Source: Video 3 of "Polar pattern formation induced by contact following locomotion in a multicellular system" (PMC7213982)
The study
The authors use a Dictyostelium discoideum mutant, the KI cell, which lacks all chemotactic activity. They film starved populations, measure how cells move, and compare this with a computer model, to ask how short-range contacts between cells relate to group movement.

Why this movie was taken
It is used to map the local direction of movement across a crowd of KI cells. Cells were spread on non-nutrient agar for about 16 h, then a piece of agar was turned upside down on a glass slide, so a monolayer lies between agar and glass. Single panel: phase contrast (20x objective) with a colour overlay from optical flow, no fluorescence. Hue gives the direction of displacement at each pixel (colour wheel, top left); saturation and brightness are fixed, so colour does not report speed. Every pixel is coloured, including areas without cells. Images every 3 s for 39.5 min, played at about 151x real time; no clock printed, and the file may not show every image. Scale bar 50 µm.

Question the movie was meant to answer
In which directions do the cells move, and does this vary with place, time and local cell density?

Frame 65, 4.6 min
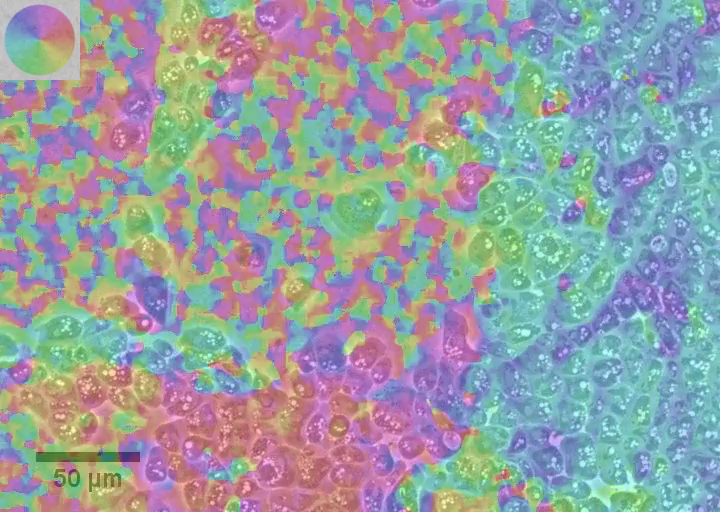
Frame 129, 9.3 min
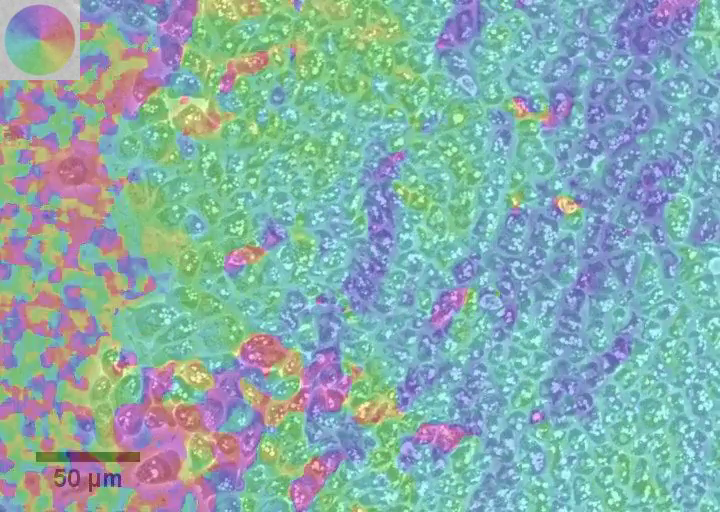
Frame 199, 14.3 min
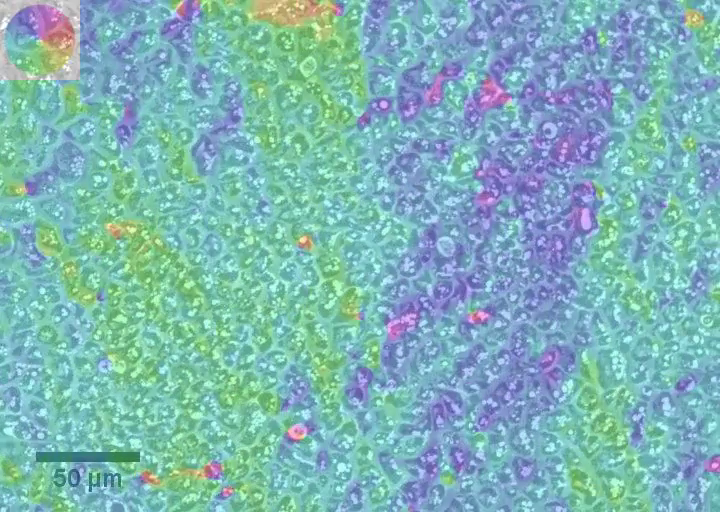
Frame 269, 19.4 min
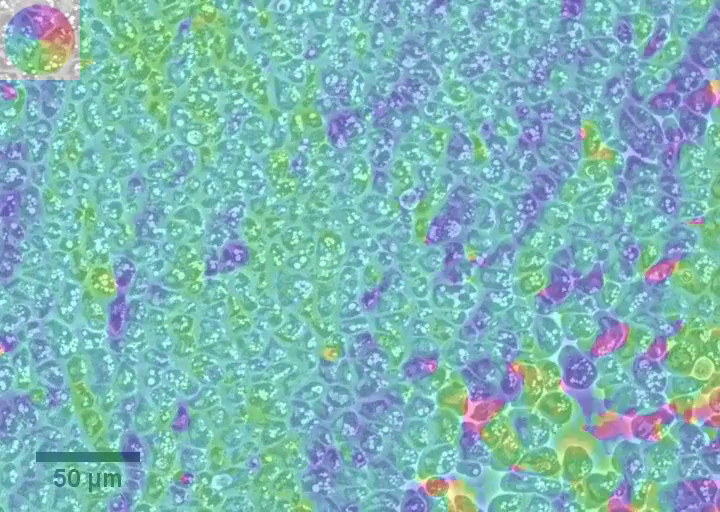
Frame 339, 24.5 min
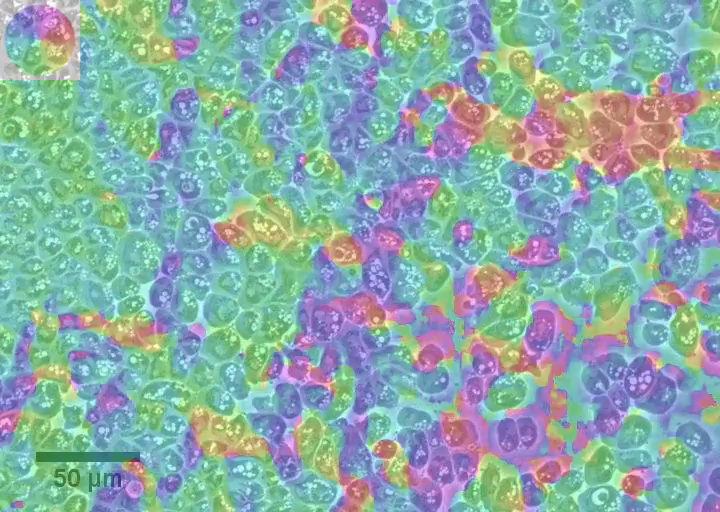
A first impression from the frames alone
Nearly standing oblique domains of heading that cells stream through, like a transverse ripple inside the ordered band. Seen: while almost all cells head leftward, an up-left diagonal domain forms by about 11 min and stays in nearly the same place until about 17 min, with an abrupt border in places. By about 16-17 min a second up-left patch lies upstream, roughly 100 µm away (read off the sheets), separated by left to down-left cells. The notes put the pattern drift at about 5 µm/min against a cell speed of about 23 µm/min. Inference: each cell must turn up-left on entering and turn back on leaving, so the heading belongs partly to the place and not only to the cell. A band carrying a slow sideways undulation is more than a uniform polar band; neighbour alignment, a fixed feature of agar or glass, or a trail laid by earlier cells could each produce it.

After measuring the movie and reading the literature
Cells stream through near-standing stripes of direction
Inside a moving band of amoebae there are zones where everyone veers up or down; the zones creep far slower than the cells, so cells flow through them, turning as they enter and leave, and the source paper already reports this.

The first reader saw that, inside the dense leftward-moving layer, an oblique patch of up-left heading stays nearly still while cells pass through it. This is correct, and it is one of the source paper's own results. What causes it is not tested here: no movie changes the substrate or removes contact following from a band.

Is it there? I removed the colour overlay and measured displacement from the phase-contrast texture. The result matched the authors' colours and reproduced the domain, with similar speeds on both sides. The border near the image midline is real, a turn spread over about 23 µm. The file drops images in a 1,2,2 rhythm, so the nominal clock runs about 15% short; rates assume 3 s per image.

Do cells stream through? The pattern creeps left at 4-8 µm/min while cells move at about 23. Of 36 cell-sized template tracks that passed a run-backwards check, 30 turned by more than 10 degrees both in and out (16 of 16, 7 of 10 and 7 of 10 for three overlapping starts). Most seeds were lost, so these are selected. Flow tracers agree: 83% of 250 for one start, but 49% of 252 for an earlier start, where many began inside the domain. After five minutes heading is uncorrelated along the path (-0.06) but not at the same place (0.51).

Is it the substrate? The edges move and the map stops correlating with later epochs once the band has gone. A feature that only ordered cells feel is not excluded.

Does it repeat? In the one band of Video 2 the pattern drifts at about 7 µm/min against about 16 for cells and 32 for the band, and headings persist longer inside the band than outside. The tgrB1 movie showed no band by eye.

The paper describes alternating stripes about 125 µm wide, calls them almost immobile, concludes that the same cells experience them in sequence, and draws the crossing path; single-cell tracks support it. It attributes them to contact following by model comparison and leaves a full analysis to future work. A regular ripple is not shown: the autocorrelation has a trough but no clear second peak.

Left over are a slow measured drift and a coarse hint that simulated patches are more mobile than real ones. The finding is real and already published, so it scores low.

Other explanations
1. Fixed feature of agar or glass, about 18%. For: r stays 0.63 at zero shift after 3.75 min. Against: the edges move 23-47 µm in 9 min, and the map of frames 141-180 correlates 0.13, 0.12, -0.20 with the three epochs after the band, and 0.06, 0.13 before it. But r is still 0.48 in the band's tail, and disordered cells may not respond to a weak cue, so it is not excluded.
2. Trail left by earlier cells, about 12%. For: slow in the laboratory frame. Against: no persistence after the band. Not separately tested.
3. The same cells staying in the domain: contradicted by 56 of 60 template tracks turning back on leaving and by tracer paths; about 1%.
4. Optical-flow artefact near the image midline: independent PIV and tracks agree; about 1%.
5. Stage drift: opposite vertical motion in neighbouring zones at the same time; <1%.

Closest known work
PMC7213982 (opened; the source): same movie, same stripes, same near-immobility, same conclusion that cells cross them. Left as new: only a measured non-zero drift in two bands and denser crossing counts. PMC13710842 (opened by passages; same group, 2026): spiral arms made of KI travelling bands; the returned passages do not report standing heading stripes. 'Cross-sea' states of flocking models were searched for; no matching paper came back.

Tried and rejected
Overlay artefact, pattern carried by cells, repeated frames in the main file (none). Fixed substrate disfavoured, not excluded. First tracer windows too short and one rerun failed on a missing file; redone in a check. Template tracking of cells, absent from the first version, was added. Measurements against the reading: 49% of 252 for the frame-130 tracers; 3 of 10 template tracks failing both turns at each of two starts; zero-shift correlation only slightly below the best shift; weak long-lag correlations in Video 2; simulation drift. The 'um/min' printed for the band front in a check assumes 1 min per step and was doubled for the 0.5 min step.

